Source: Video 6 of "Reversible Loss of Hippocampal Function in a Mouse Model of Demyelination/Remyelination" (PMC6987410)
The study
The authors feed mice cuprizone, a copper chelator that damages oligodendrocytes and causes demyelination, then return them to normal diet, when remyelination is expected. They image the same animals weekly through a window implanted over the hippocampus. This arm received no rapamycin.

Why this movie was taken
It is one of a series from mouse 1 (male, Thy1-jRGECO1a line 8.31) at different stages. By file number this is CA1 on day 58 from the start of cuprizone, 5 days after return to normal diet; the frames themselves show only a clock. The mouse is lightly anaesthetised and no stimulus is given. Projection neurons express the red calcium indicator jRGECO1a, shown in grey (brighter when calcium rises with firing); its signal is mainly cytosolic and weaker in nuclei. Single panel, two-photon, 1100 nm excitation, acquired at 30 Hz with pairs of frames averaged for analysis. The clock runs from 0.20 to 199.73 s. No scale bar.

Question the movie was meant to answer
What spontaneous calcium activity do CA1 neurons show at this stage, in how many cells and in what temporal pattern?

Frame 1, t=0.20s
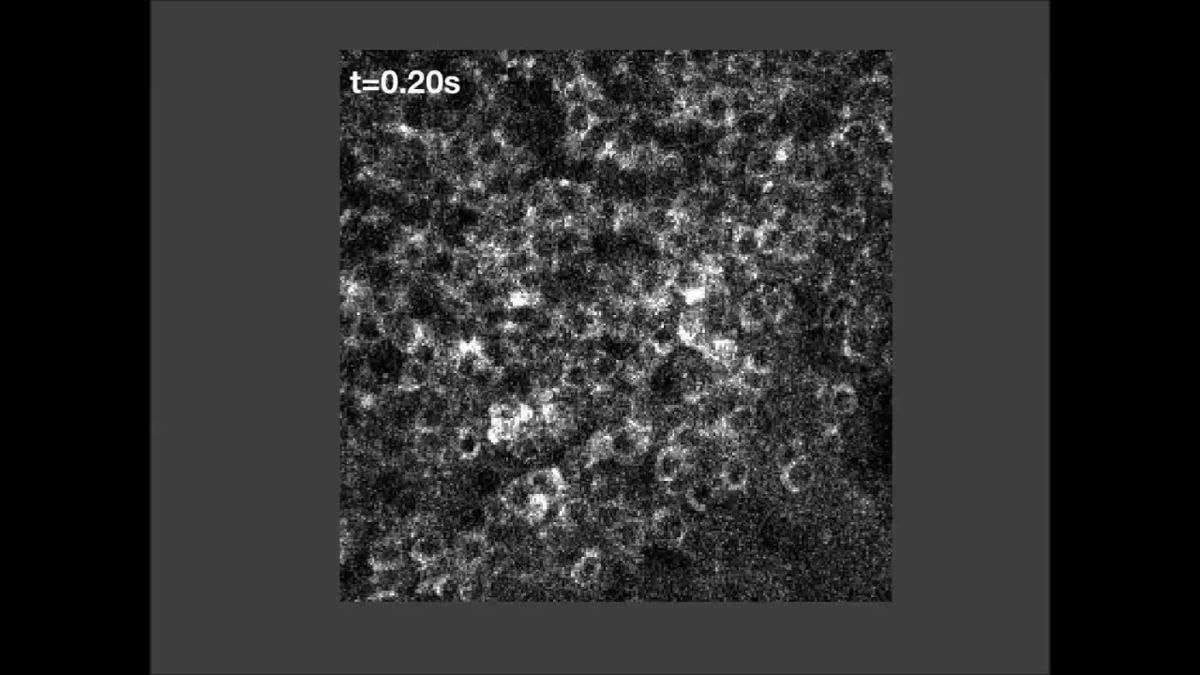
The field is the CA1 pyramidal layer, where excitatory projection neurons sit packed side by side: many appear as rings, because jRGECO1a fills a thin shell of cytosol around a large, dimmer nucleus. These cells receive excitation from CA3 and entorhinal cortex and are restrained by local interneurons, including basket cells whose axons are often myelinated. In healthy CA1, firing is typically sparse. Each burst of spikes opens voltage-gated calcium channels, so calcium in the soma jumps quickly and then declines over roughly a second as pumps clear it and the indicator releases it. Cuprizone kills oligodendrocytes, and losing myelin could alter spike timing, the energy supply to axons and the balance of excitation and inhibition. Five days after the toxin's withdrawal, repair has probably begun but is unlikely to be complete; myelin itself is not visible here. The recording asks how many neurons fire unprompted, and whether alone or together.

At the outset most somata sit at a low, similar calcium level, with no field-wide discharge. A few neurons, some in adjacent groups near the centre and below it, are much brighter. They may be firing, or may simply express more indicator or hold chronically raised calcium; only their change over time can separate these.

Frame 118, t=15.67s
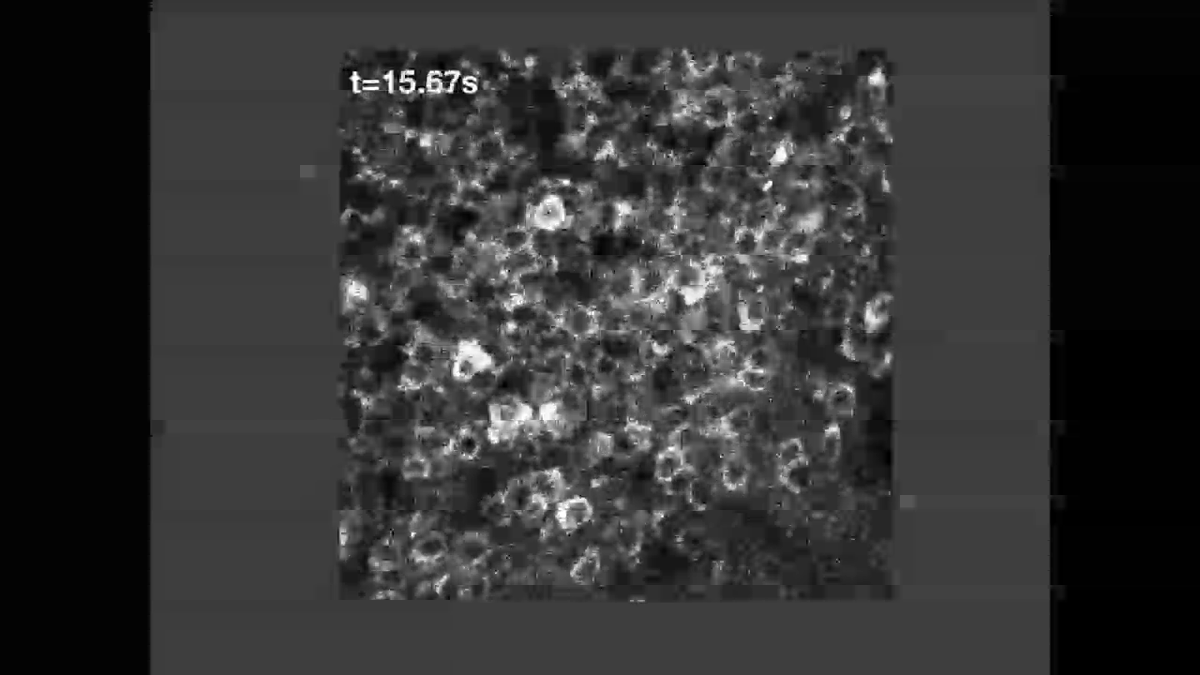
CA1 neurons are firing unprompted, mostly as small, changing subsets within a quiet layer. The group below the centre, bright at the start, has fallen to near its neighbours' level by about 3 s, partly brightens near 10 s and is strongly bright again now. Two cells right of centre are bright at 10.5 s and dim by 13 s. This rise and fall settles the earlier doubt for these cells: they had raised calcium from repeated bursts, not simply more indicator. One neuron in the cluster lower down is bright throughout but climbs further between about 2 and 7 s before settling back, so it both fires and starts from a higher floor, probably from higher expression or raised resting calcium.

At 15.67 s about fifteen scattered somata are clearly above their own baselines, and all but one of them rose within the last 0.4 s, from about three active just before. So abrupt a joint start does not fit the chance overlap of slow calcium decays. Because the cells are scattered, shared input, perhaps a CA3-driven population burst, is likelier than spread between neighbours. Nothing here yet ties this pattern to myelin loss.

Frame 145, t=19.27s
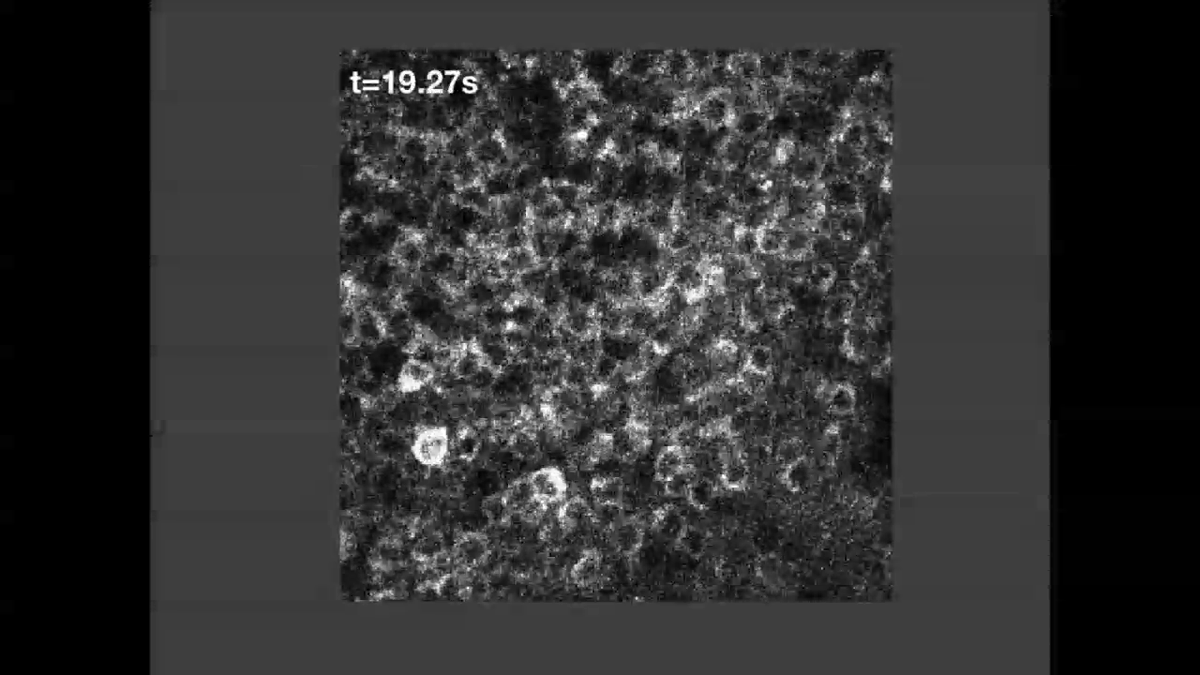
The coordinated episode ends quickly, and CA1 returns to firing in ones and twos. Most somata that were bright together at 15.67 s, including the large upper-central one and most of the group below centre, have fallen sharply by 16.47 s. Calcium that clears this fast leaves less room for chance overlap of slow decays, so the earlier co-activity probably reflected near-synchronous bursts, though one event cannot prove it.

Different neurons then take turns. One right of centre is bright at 16.47 s, fades, and flares again at 18.07 s; a neuron at left peaks near 16.87 s, dims, and rises again at 18.87 s. Such repeats suggest separate bursts about 2 s apart. Two nearby lower cells peak one after the other, at about 18.1 and 18.9 s, and another at lower left is newly bright at 19.27 s. With no steady direction, a travelling wave is unlikely; patchy excitatory input under local inhibition is a plausible cause.

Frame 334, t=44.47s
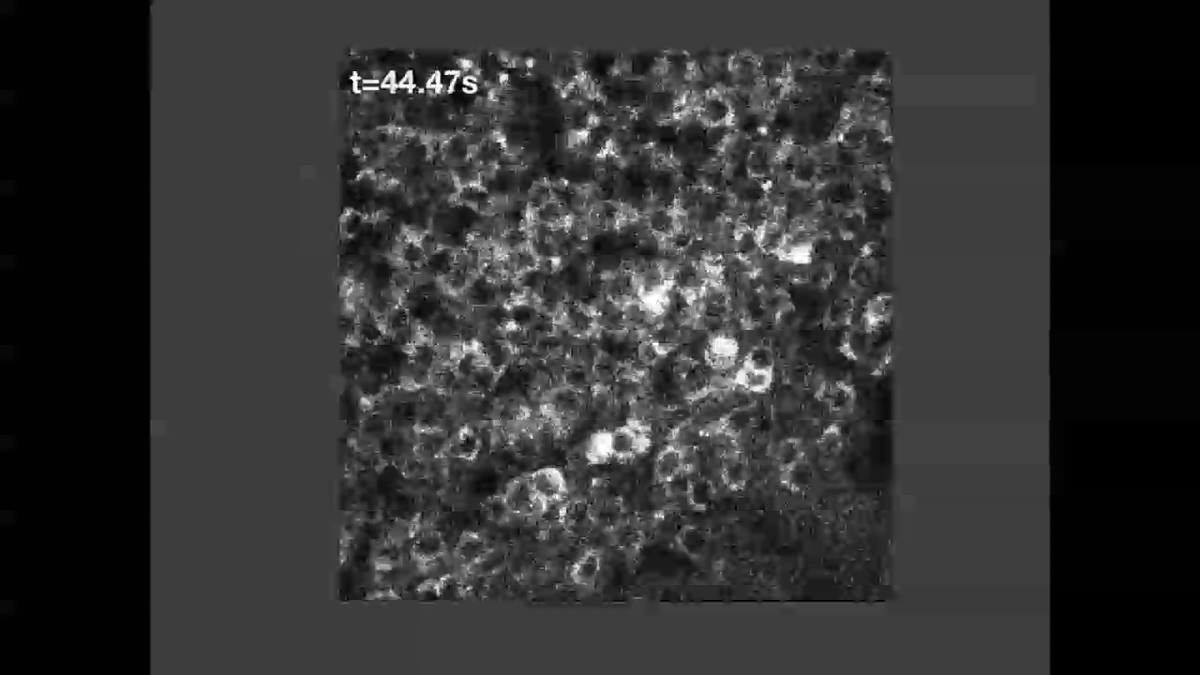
CA1 stays sparse for most of these 25 s, with different neurons taking turns; the fullest moment is near 21 s, when about a dozen cells are active for less than a second. The strongly active neuron at lower left is quiet by 23.67 s, when a cell beside it and one near the top are bright. Two adjoining cells at lower right follow at 27.67 s, a single lower cell at 31.67 s and a right-hand cell at 36.07 s. Inhibition and limited excitatory drive probably keep most cells below threshold.

By 44.47 s about six or seven somata are bright, including two touching cells below centre and several right of centre. This is only slightly above the usual four or five, and more than half of them had already risen 0.4 s earlier, so it does not match the abrupt joint start at 15.67 s. Overlap of independent bursts explains it well enough, although neighbouring cells could share local inputs.

One neuron in the lower cluster has the highest resting brightness of its group and also flares repeatedly, near 24, 28 and 33 s. High expression or raised resting calcium sets its floor, and separate bursts add to it.

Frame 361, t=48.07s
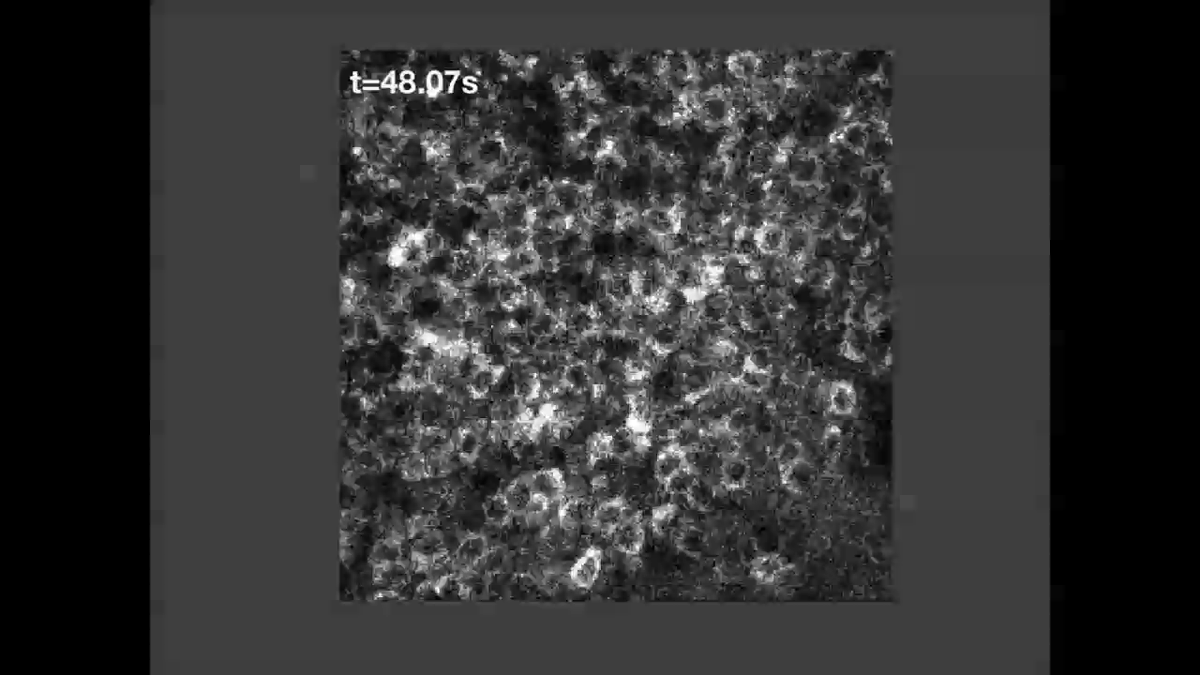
CA1's small group breaks up cell by cell, and after a short lull activity starts to climb across the whole layer. The central and upper-right cells have dimmed by 45.27 s. The left cell of the touching pair and another right of centre fade only over about 1.6 s, while the pair's right-hand partner drops sooner. These unequal decays suggest that burst length differed between cells, or that some fired again.

Other neurons then take over: one right of centre at 46.07 s, one just above the pair at 46.87–47.67 s and a lower cell at 47.67 s. The lowest cell flares within the last 0.4 s, a fast rise that fits a spike burst. The persistently bright lower-cluster neuron flares again at 46.07 s and falls back by 46.87 s.

From about 47.3 s the number of raised somata reaches roughly twice its usual level and the average signal of the layer rises with it. The recruits are scattered and not synchronous, so a general increase in excitation or a lightening of inhibition is likelier than one shared burst; a change in anaesthetic depth could do the same.

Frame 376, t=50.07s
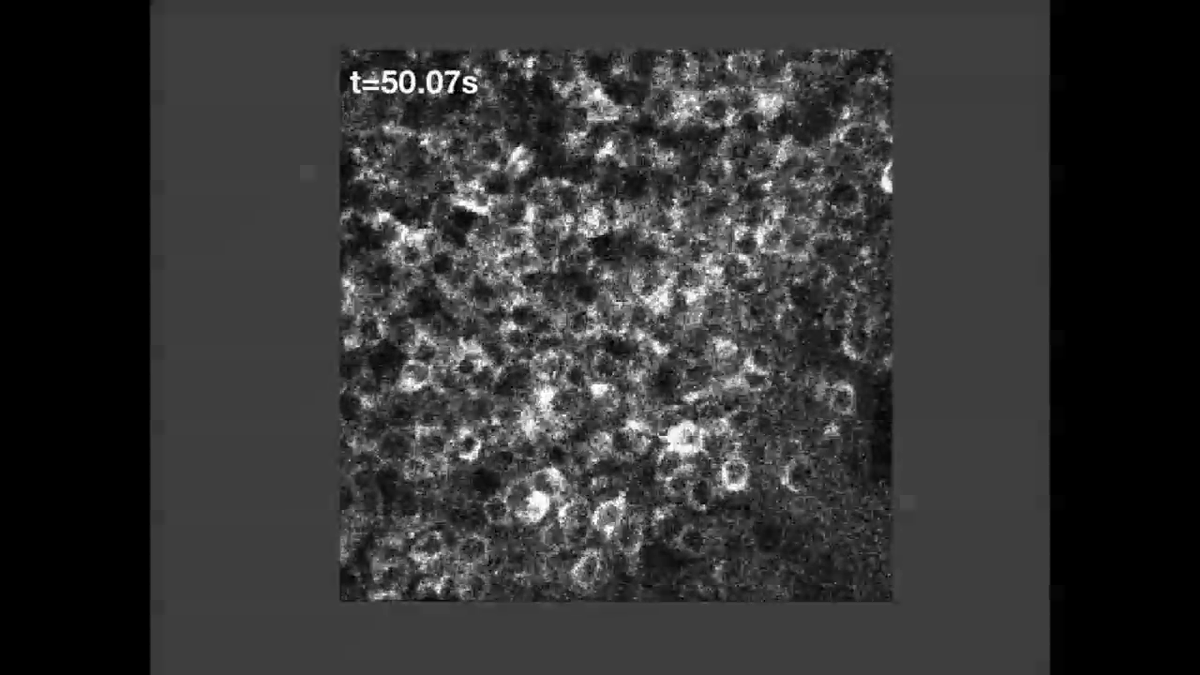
CA1 is in a spell of raised activity, handing firing from one set of neurons to another while about eleven cells on average are active at a time, roughly twice the usual number. The lowest cell, which flared just before 48.07 s, stays bright to about 48.47 s and then declines over the next second or so, as expected when calcium is cleared after a short burst. The neuron at upper left brightens further by 48.47 s, holds until 49.27 s and is dim by 50.07 s, which suggests added spikes kept its calcium raised.

Among the others, a cell at the right peaks near 48.47 s and its touching neighbour at 48.87 s. Two left-hand cells are newly bright at 49.27 s. By 50.07 s, four or five lower somata are bright together, though one had already risen by 49.67 s. The staggered starts point to raised excitability that lets many cells fire in their own time, not to one synchronous drive. Pairs of neighbours recur, but close packing alone would make some adjacent firing likely. Even now most somata remain near their low level.

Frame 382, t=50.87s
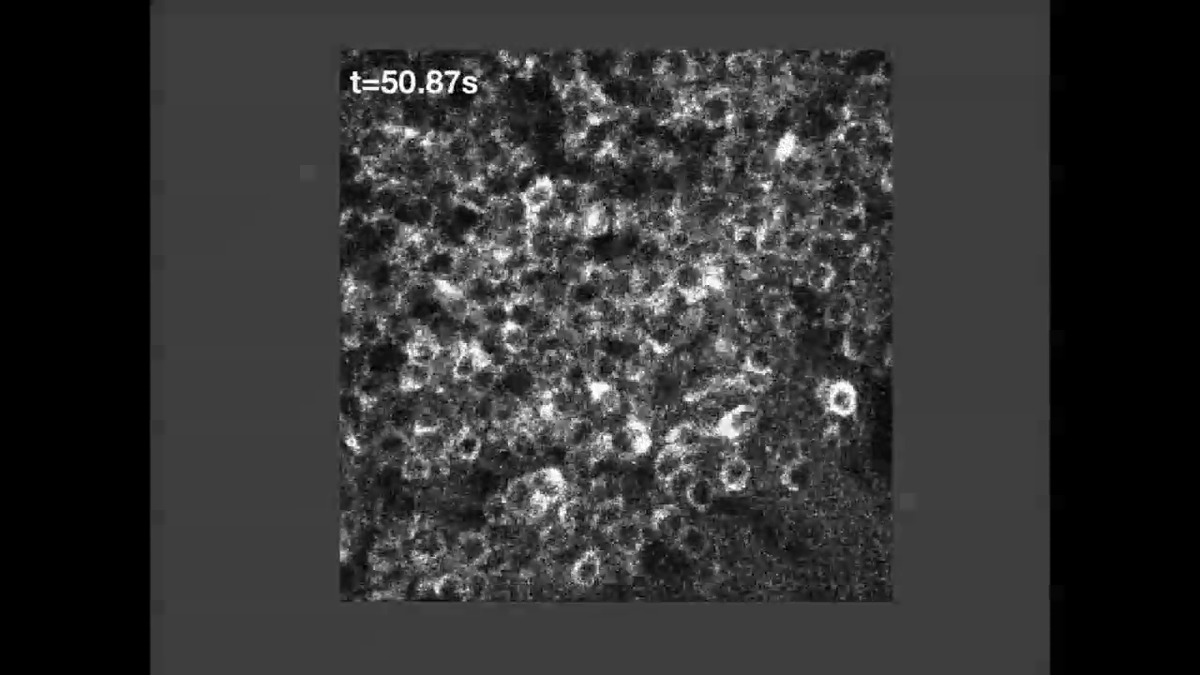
CA1 replaces most of its active set within 0.8 s, yet the total stays at about twice the usual level: the spell of raised activity is kept up by constant turnover, not by a fixed group firing on. The strongest lower right-of-centre neuron at 50.07 s is already fading by 50.47 s. In the cluster below centre, one neuron dims as its touching partner peaks at 50.47 s, and both are lower by 50.87 s. Touching cells peaking in turn argues against a strictly simultaneous drive to the cluster; each probably integrates its own mix of excitation and inhibition.

A left-hand neuron brightens by 50.47 s and has largely faded by 50.87 s, consistent with a very short burst. The far-right neuron instead climbs across both steps, suggesting continued spiking. By 50.87 s, new activity appears in separated cells: one at upper right, one above centre and two in the lower layer. Most other somata remain low, so even at this level the layer is far from a joint discharge.

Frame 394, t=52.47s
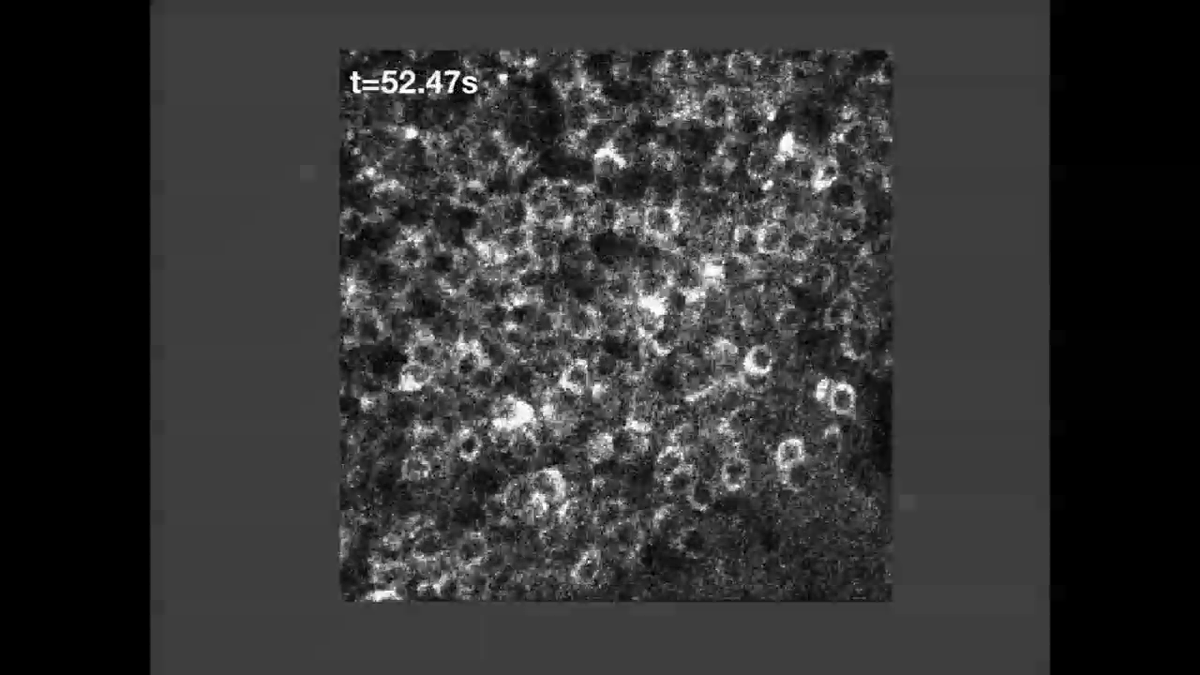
CA1 keeps recruiting new neurons as others fall silent, with about a dozen active throughout, so the spell of raised activity continues. The far-right neuron stays strongly active until about 52.07 s, then begins to fade. A touching partner joins it by 51.27 s and also dims by 52.47 s. Calcium held this high for over a second suggests repeated spiking, and the offset starts fit partly shared input better than strict synchrony. In contrast, the lower right-of-centre neuron fades to near background by 51.67 s.

A neuron above centre is active at 51.67–52.07 s. Another nearer the top flares at 52.07 s and has partly declined 0.4 s later. By 52.47 s, several separated cells have brightened, including one at the centre, one below it to the left and one at lower right, while an upper-right neuron has fired again after dimming. With the number active nearly steady, these are successive recruits within one prolonged excitable state; no single moment stands out as a joint start.

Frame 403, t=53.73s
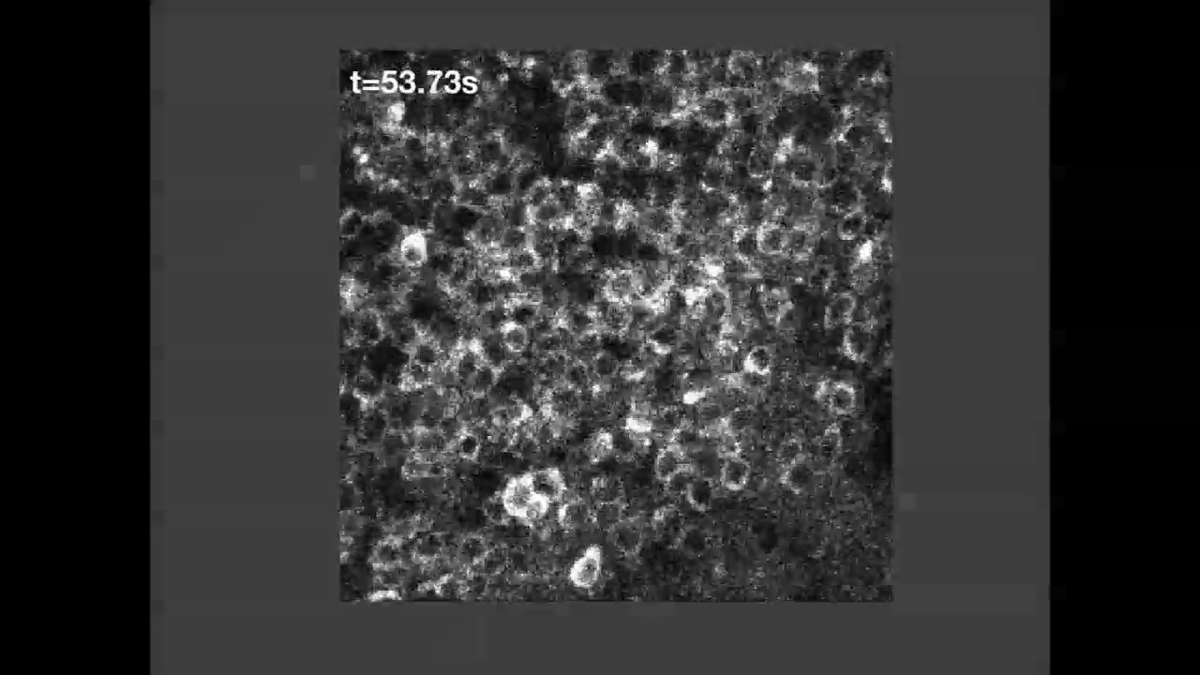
CA1 remains in its spell of raised activity, with its neurons still peaking in sequence. The lower-right neuron that was bright then dims by 52.87 s, while its neighbour to the left brightens and fades over the next 0.8 s. The ring-shaped neuron right of centre also peaks at 52.87 s, and the central cells have weakened by 53.73 s. The average signal of the whole layer is near its highest of the recording so far, but staggered peaks favour many separate bursts under a common rise in excitability over one synchronous drive.

The lowest neuron, apparently the one that burst near 48 s, flares by 53.27 s and stays bright at 53.73 s. A left-hand neuron rises from near background within the last 0.46 s, as a spike burst would produce. In the cluster below centre, the left neuron brightens sharply while the one touching it from below is also raised, so these cells can overlap as well as alternate, perhaps through shared input.

A compact spot near a thin process brightens by 53.27 s as the ring-shaped neuron dims; whether it is that cell's dendrite or part of another neuron is unclear.

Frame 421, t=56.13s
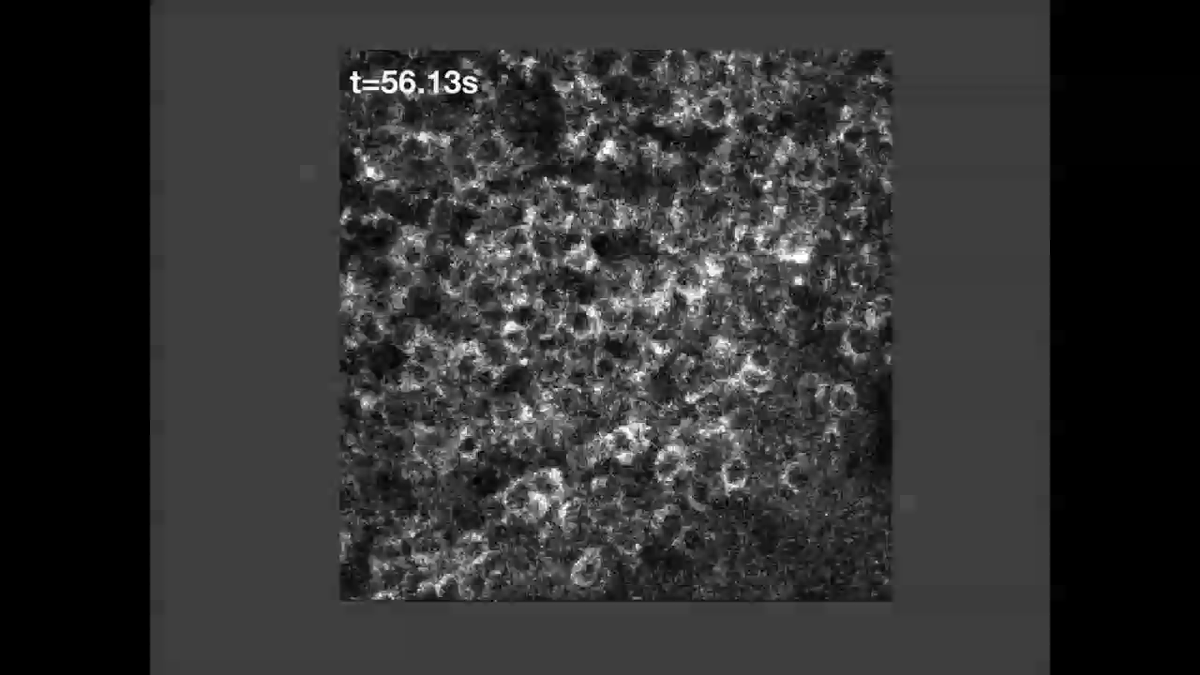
CA1's spell of raised activity ends here, about seven seconds after it began: many cells are still active at 54.3 s, but within about a second the number falls back to its usual level and the layer's average signal drops with it. The left-hand neuron bright at 53.73 s has largely faded by 54.13 s, and the lowest neuron is only modestly raised by 54.53 s. Two upper-right neurons flare at 54.13 s and fade as a neighbour brightens. Cells near the top peak around 54.93 s, followed by a ring-shaped neuron left of centre and another in the lower layer. Below centre, activity shifts from one touching neuron to its partner, which peaks near 54.93 s and then declines, again suggesting partly separate control by excitation and inhibition.

At 55.73 s a neuron above centre flares, and a thin process beside a nearby soma brightens, perhaps calcium entering a dendrite during spiking. Both have dimmed 0.4 s later, though the softer image at 56.13 s may exaggerate the drop. So prompt an end suggests that a shared excitable state switched off; a brief arousal under light anaesthesia or a bout of stronger entorhinal or CA3 drive are guesses.

